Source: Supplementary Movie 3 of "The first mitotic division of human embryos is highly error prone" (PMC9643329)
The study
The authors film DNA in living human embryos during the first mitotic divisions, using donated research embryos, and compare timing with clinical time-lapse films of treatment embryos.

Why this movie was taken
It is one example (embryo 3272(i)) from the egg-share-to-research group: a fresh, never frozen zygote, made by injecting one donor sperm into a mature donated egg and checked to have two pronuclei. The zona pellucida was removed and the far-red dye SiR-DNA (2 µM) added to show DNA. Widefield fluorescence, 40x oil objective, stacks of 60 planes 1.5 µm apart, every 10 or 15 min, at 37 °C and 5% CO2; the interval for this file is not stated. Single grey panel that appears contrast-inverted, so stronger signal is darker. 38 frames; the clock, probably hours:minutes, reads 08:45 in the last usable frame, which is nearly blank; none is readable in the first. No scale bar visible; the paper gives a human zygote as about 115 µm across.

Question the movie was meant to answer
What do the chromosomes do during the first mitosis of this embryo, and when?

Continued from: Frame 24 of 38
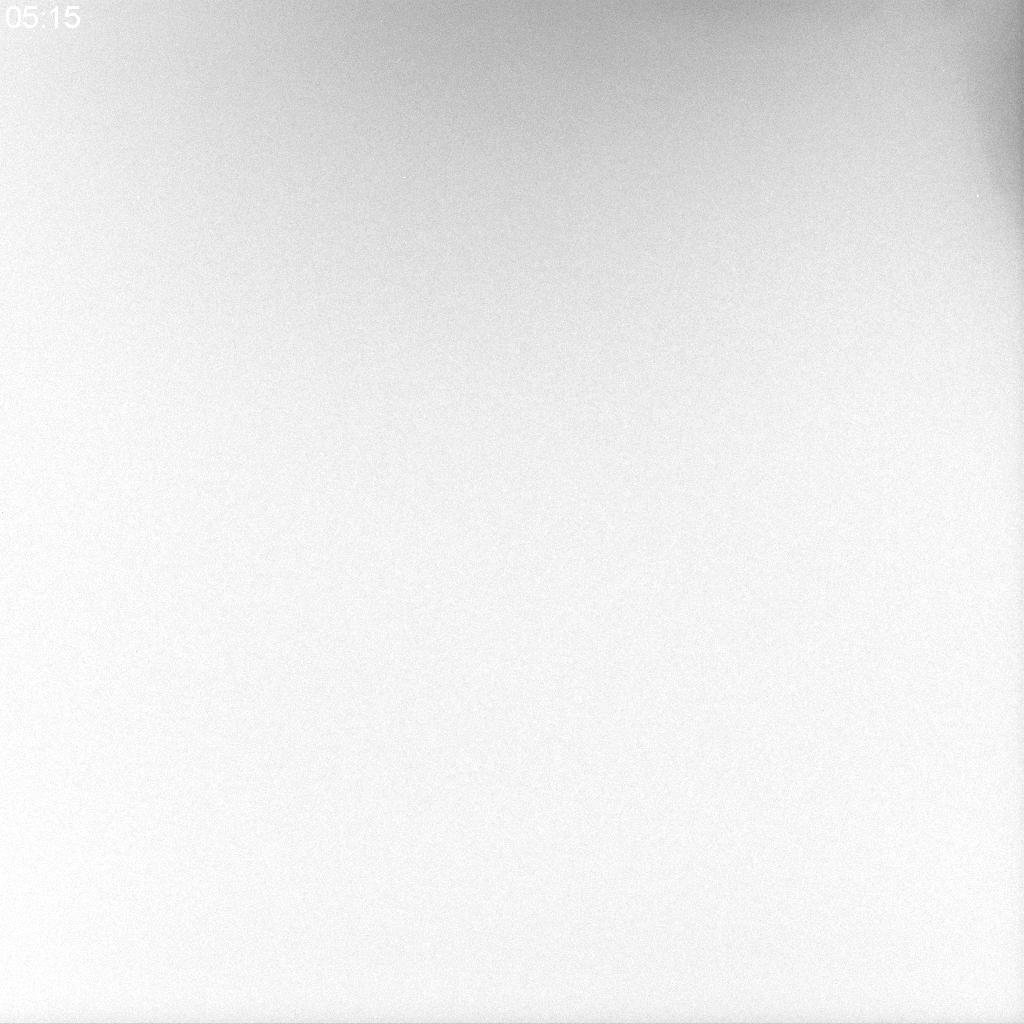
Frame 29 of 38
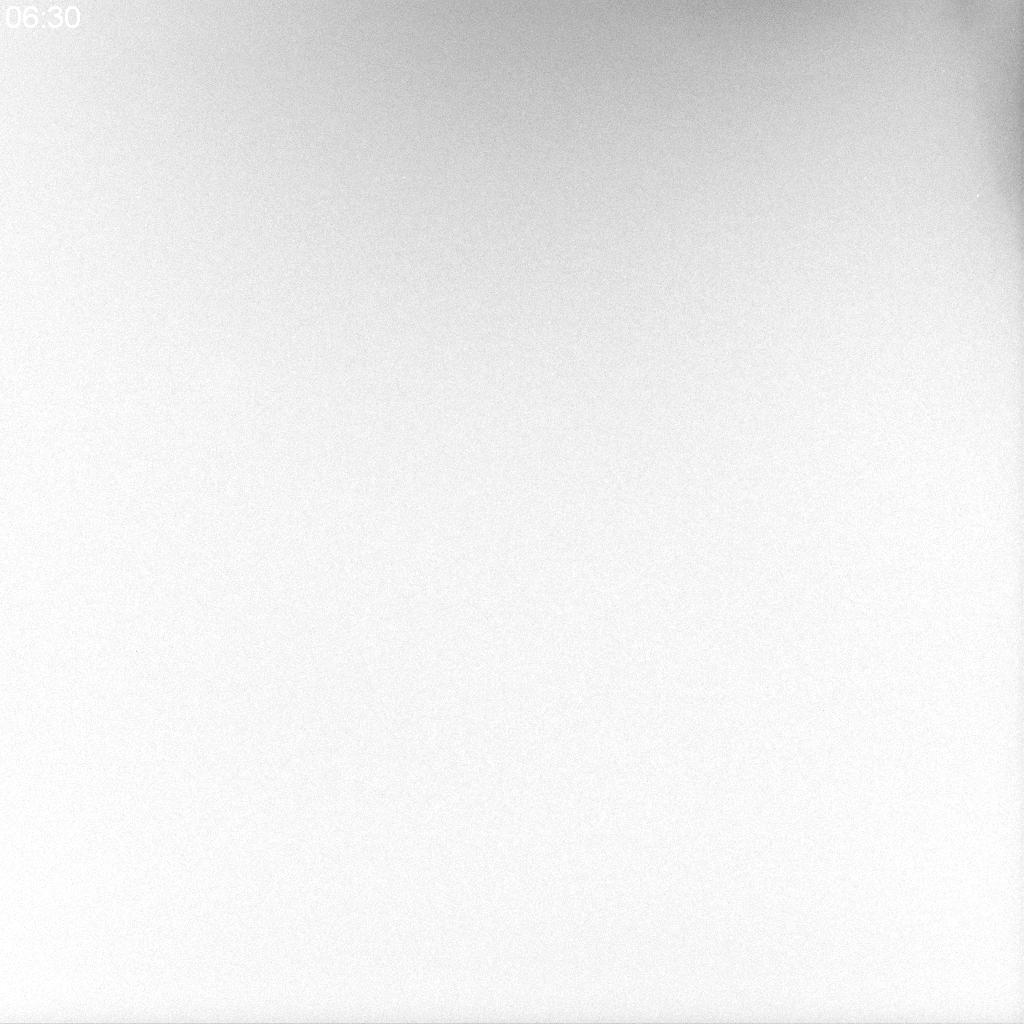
The two-cell embryo remains out of view, so nothing can be read about its chromosomes, nuclei or blastomeres between 05:15 and 06:30. The diffuse haze and the stained edge at the corner hold nearly the same place; after 06:00 the haze creeps only about 2 µm toward that corner. If they belong to the embryo or its neighbouring material, this favours one abrupt displacement followed by at most slow creep, whether the embryo or the imaged field moved.

The persisting haze shows neither how the cells are faring nor whether the separate DNA spots became micronuclei. Judging from the usual length of the human two-cell stage, both blastomeres are probably still in interphase, replicating DNA within their new nuclei, but that is inference from other embryos. The first mitosis of this embryo is therefore documented only up to the probable nuclear rebuilding at 05:00.

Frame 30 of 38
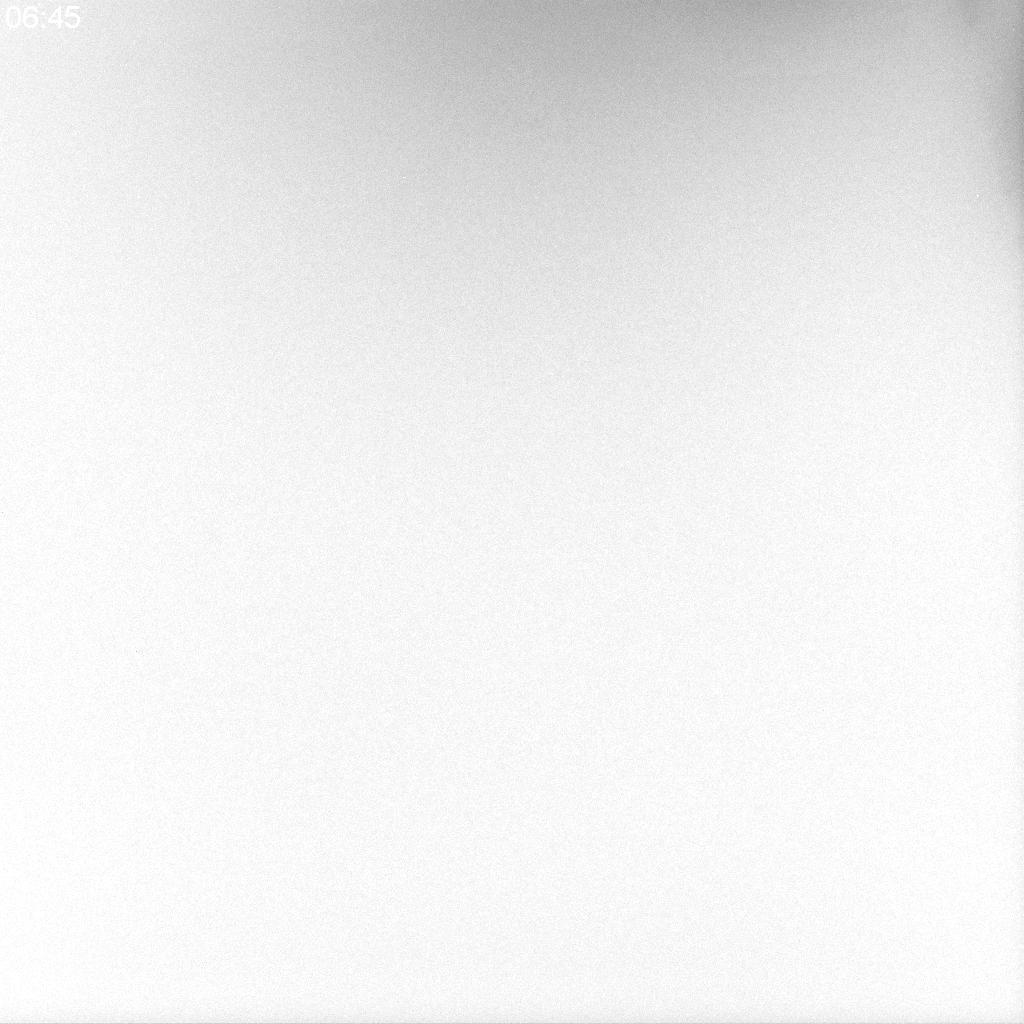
The two-cell embryo is still out of view at 06:45, so this interval shows nothing about its chromosomes, nuclei or blastomeres. The diffuse haze reaches no further into the field than at 06:30, and it and the stained edge at the corner shift by less than 1 µm. Changes this small point to slight movement or refocusing of out-of-view material, not to a cell event such as division or lysis.

About three and three-quarter hours have passed since the two chromosome sets were clearly apart at 03:00. Judging from other human embryos, both blastomeres are probably in interphase with their DNA decondensed, well before a second mitosis would be expected. Whether the DNA spots left outside the main masses became micronuclei remains unanswered.

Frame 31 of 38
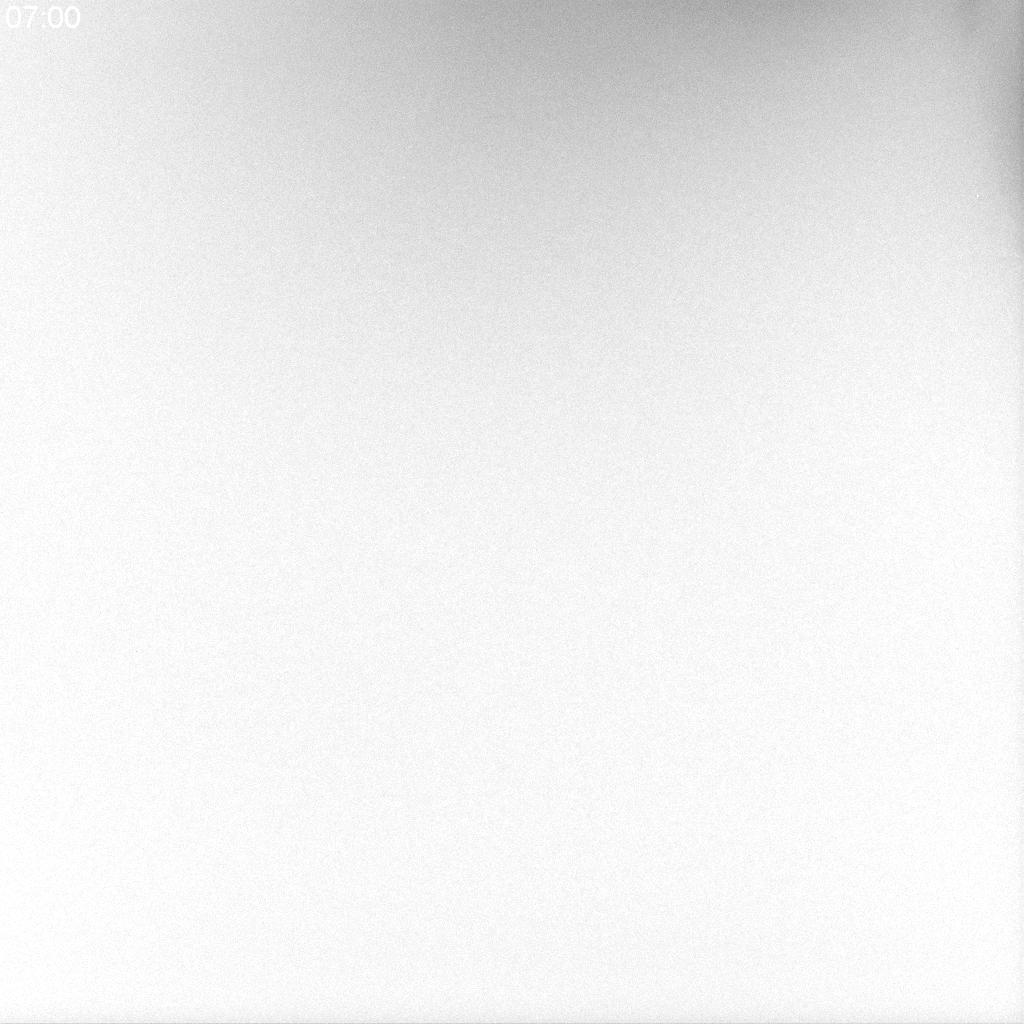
The two-cell embryo stays out of view at 07:00, and nothing about its chromosomes, nuclei or blastomeres can be read from this interval. The diffuse haze reaches only one or two micrometres further into the field than 15 minutes earlier, and the stained edge at the corner keeps nearly the same place and strength. A change this small fits slight movement or refocusing of material just outside the field better than an embryo drifting back.

About four hours after the chromosome sets were clearly apart, both blastomeres are probably still in interphase, but this is inferred from other human embryos. This movie cannot show whether they have begun copying their DNA, or what became of the separate DNA spots.

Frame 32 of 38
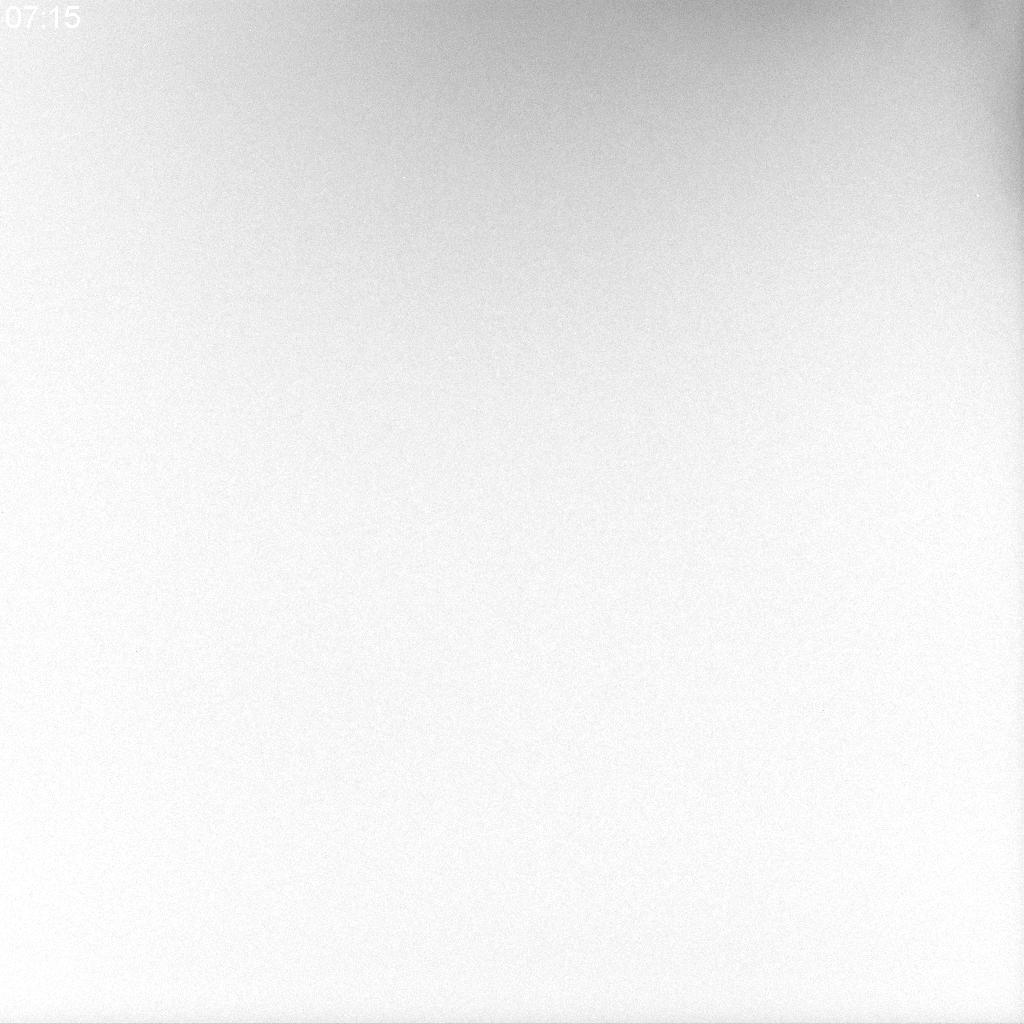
The two-cell embryo is still out of view at 07:15, so this interval adds nothing about its chromosomes, nuclei or blastomeres. The diffuse haze reaches no further into the field than at 07:00, and the stained edge at the corner stays almost where it was. If an embryo were drifting back, I would expect an outline or a DNA mass to emerge. Neither does, so the material outside the view has probably barely moved.

Both blastomeres are probably still in interphase, judging from the timing of other human embryos. The fate of the separate DNA spots stays open.

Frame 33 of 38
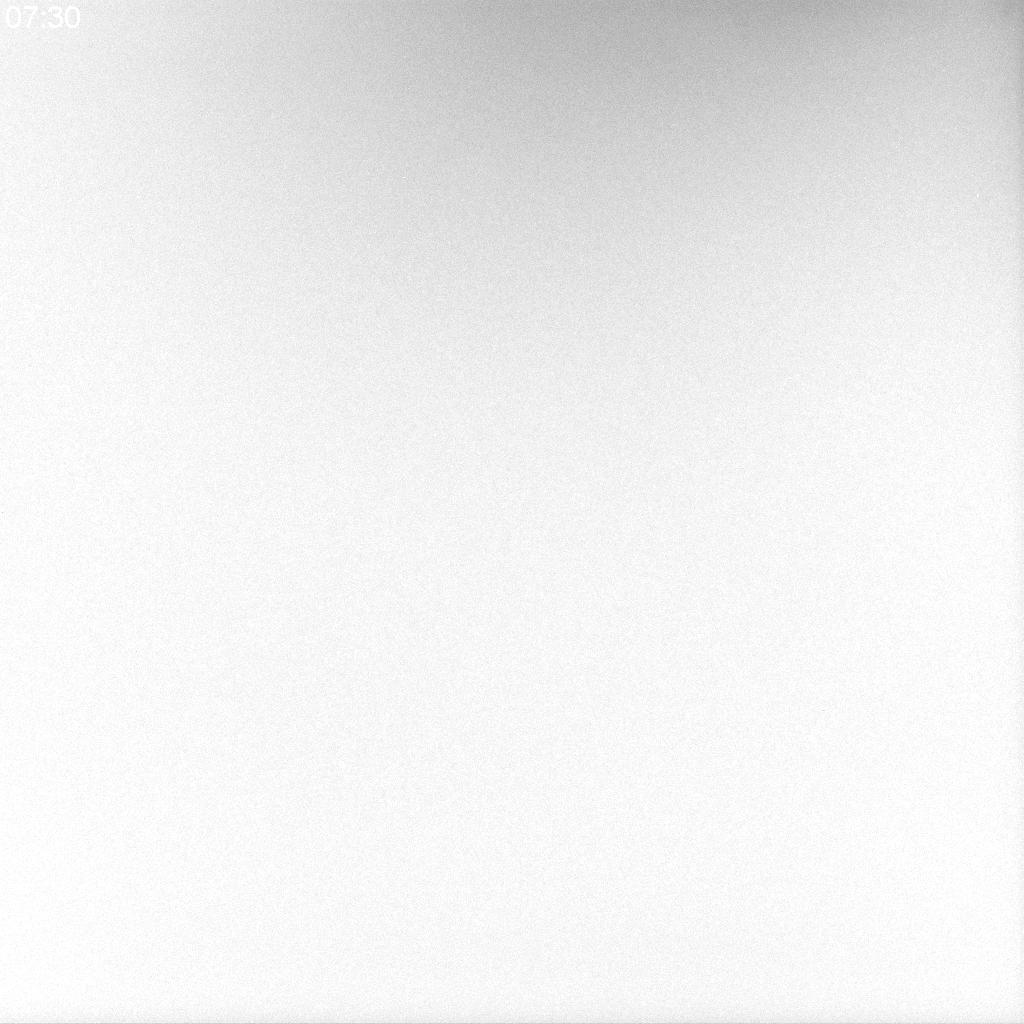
The two-cell embryo is still out of view at 07:30, so the state of its chromosomes, nuclei and blastomeres remains unknown. The stained edge at the corner, nearly fixed until 07:15, has now mostly withdrawn or blurred away, leaving only a faint trace, while the broad haze keeps roughly the same strength and shifts by only two or three micrometres toward that corner. Because one signal fades and the other does not, a general loss of dye is unlikely. The material at the corner has more likely moved a little further out of the field or out of focus, alone or together with a slight stage or focus shift, which would affect a sharp edge more than a diffuse haze.

This need not reflect any event in the embryo, whose blastomeres are probably still in interphase, judging from the timing of other human embryos.

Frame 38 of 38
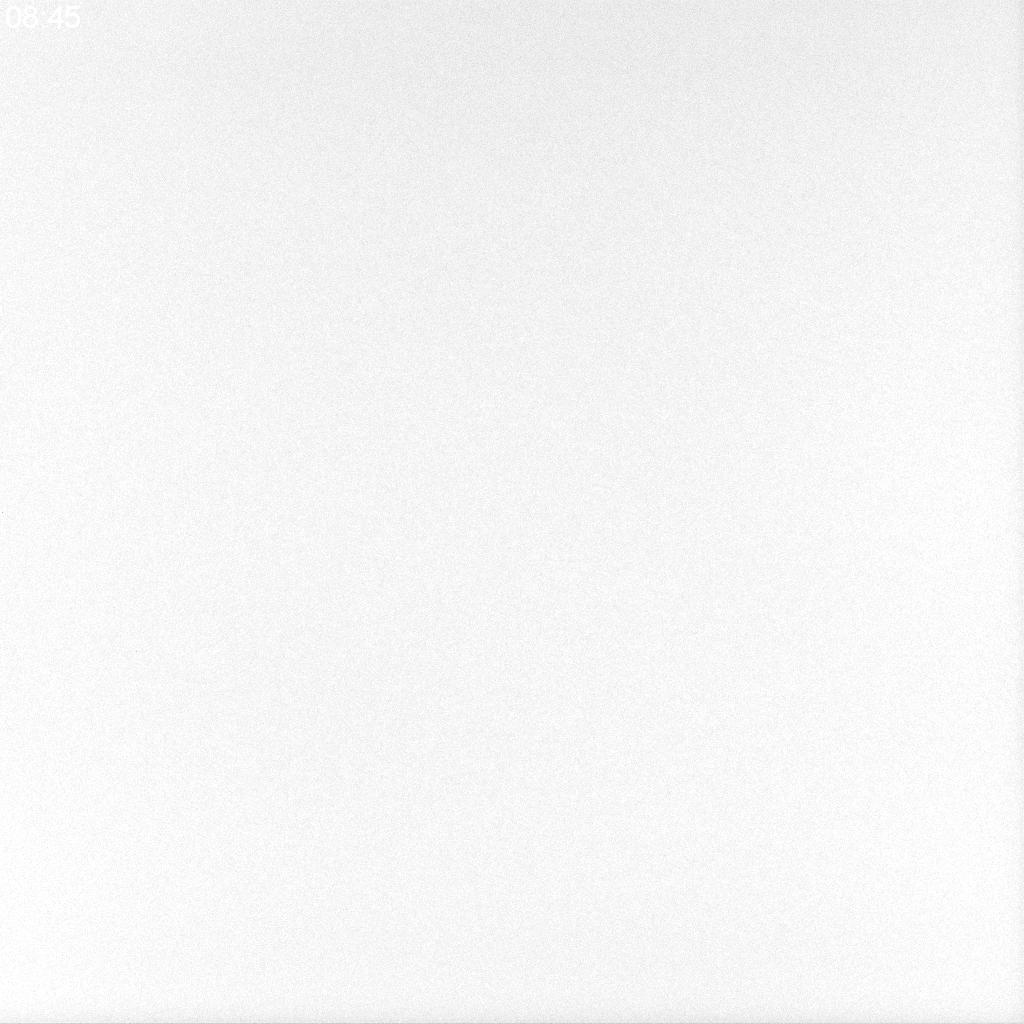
The two-cell embryo stays out of view to the end at 08:45, so its chromosomes and nuclei remain unread. The haze that had persisted since 05:15 fades sharply by 07:45 and is almost gone by 08:00, with little change afterwards. Its source, whether the embryo or neighbouring material, has probably moved further from the field or focus, although lysis or dye loss out of view cannot be excluded.

The movie's answer ends with the first mitosis: chromosomes gathered by 00:00, spent more than two hours aligning, probably began to part by 02:30, formed two clear sets by 03:00 and lay in two blastomeres by 04:00. DNA spots stayed outside the main mass, making missegregation likely, but whether they became micronuclei was not recorded. Both blastomeres would probably still be in interphase at 08:45, judging from other human embryos.

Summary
A human zygote must combine two parental genomes on a spindle, divide the copied chromosomes equally and split its cytoplasm between two blastomeres. SiR-DNA followed the DNA here; spindle forces and envelope changes are inferred.

Before the clock started, the DNA formed a crescent beside a pale, pronucleus-sized zone. That zone was gone by 00:00, probably after envelope breakdown. Chromosomes gathered into a clump by 00:45. The clump kept its outline, loosened inside between 01:00 and 01:30, then packed into a metaphase-like plate by 02:15. The mass widened along the plate's short axis by 02:30, was partly split at 02:45 and formed two distinct sets by 03:00, probably after cohesion loss. The sets lay about 22 µm apart at 03:15 and 37 µm at 03:30 as the furrow deepened. A beaded DNA trail crossed the neck at 03:45. By 04:00 two similar-sized blastomeres met at a small contact, with DNA spots outside the main masses. One visible mass formed two lobes, at least one rimmed, by 04:15 and loosened until 05:00, consistent with nuclear rebuilding. The embryo was out of view from 05:15, so the later frames say nothing about its fate.

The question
The movie answers the question partly. It shows well that chromosomes gather (frames up to 6, 00:45), align slowly (frames 7–12, to 02:15), separate (frames 13–15, 02:30–03:00) and enter two blastomeres (frames 16–19, 03:15–04:00). Anaphase most likely began between 02:15 and 02:30; because a tilted plate could mimic that first widening, 02:45 is the first time separation is certain. Furrowing shows at 03:15, against a mean of about 2 h 36 min after pronuclear breakdown in another imaged series (PMC11199590), if time zero here is that breakdown. Trailing DNA (frames 17–18) and separate spots (frames 19–23) make missegregation likely, and the authors' movie list names a lagging chromosome. The movie cannot give chromosome identities or counts, nor confirm micronuclei. Envelope breakdown is inferred from loss of the pale zone, and frames 24–38 add nothing about mitosis.

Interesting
First, the DNA trail at 03:45 became separate spots by 04:00. One moved from about 20 to 13 µm from its main mass without merging, and others lay at the contact, close to where the trail had crossed. In other human zygotes lagging chromosomes stayed out of the main nucleus and became micronuclei (PMC11199590). A broken bridge could also explain the trail, and in human cell lines SiR-DNA under imaging light itself causes anaphase bridges (PMC10509460). I am fairly sure of the spots, not their origin. Centromere and lamin markers, a different DNA label, then single-blastomere sequencing would test it.

Second, early separation looked slow: about 7, 12 and 14 µm at 02:30, 02:45 and 03:00. In the authors' Movie 1, with the same dye and a widefield microscope, the sets went from about 5 to 17 µm in 15 minutes and 26 µm in 30. Chromatids still joined or wrongly attached could resist the spindle here, but a spindle pointing partly out of the plane would also shorten these distances, so confidence is low to moderate. Faster three-dimensional imaging with spindle and kinetochore markers would separate these.

Third, the furrow indented first on the side where the chromosomes lay slightly closer to the cortex, roughly 49 versus 55 µm at 03:00, before the furrow formed. A nearer spindle may signal that cortex sooner, but the difference is small and one-sided furrowing also occurs in other zygotes, such as the worm's (PMC12013513). Confidence is low from one projected view; imaging RhoA activity and spindle position across many zygotes would test it.

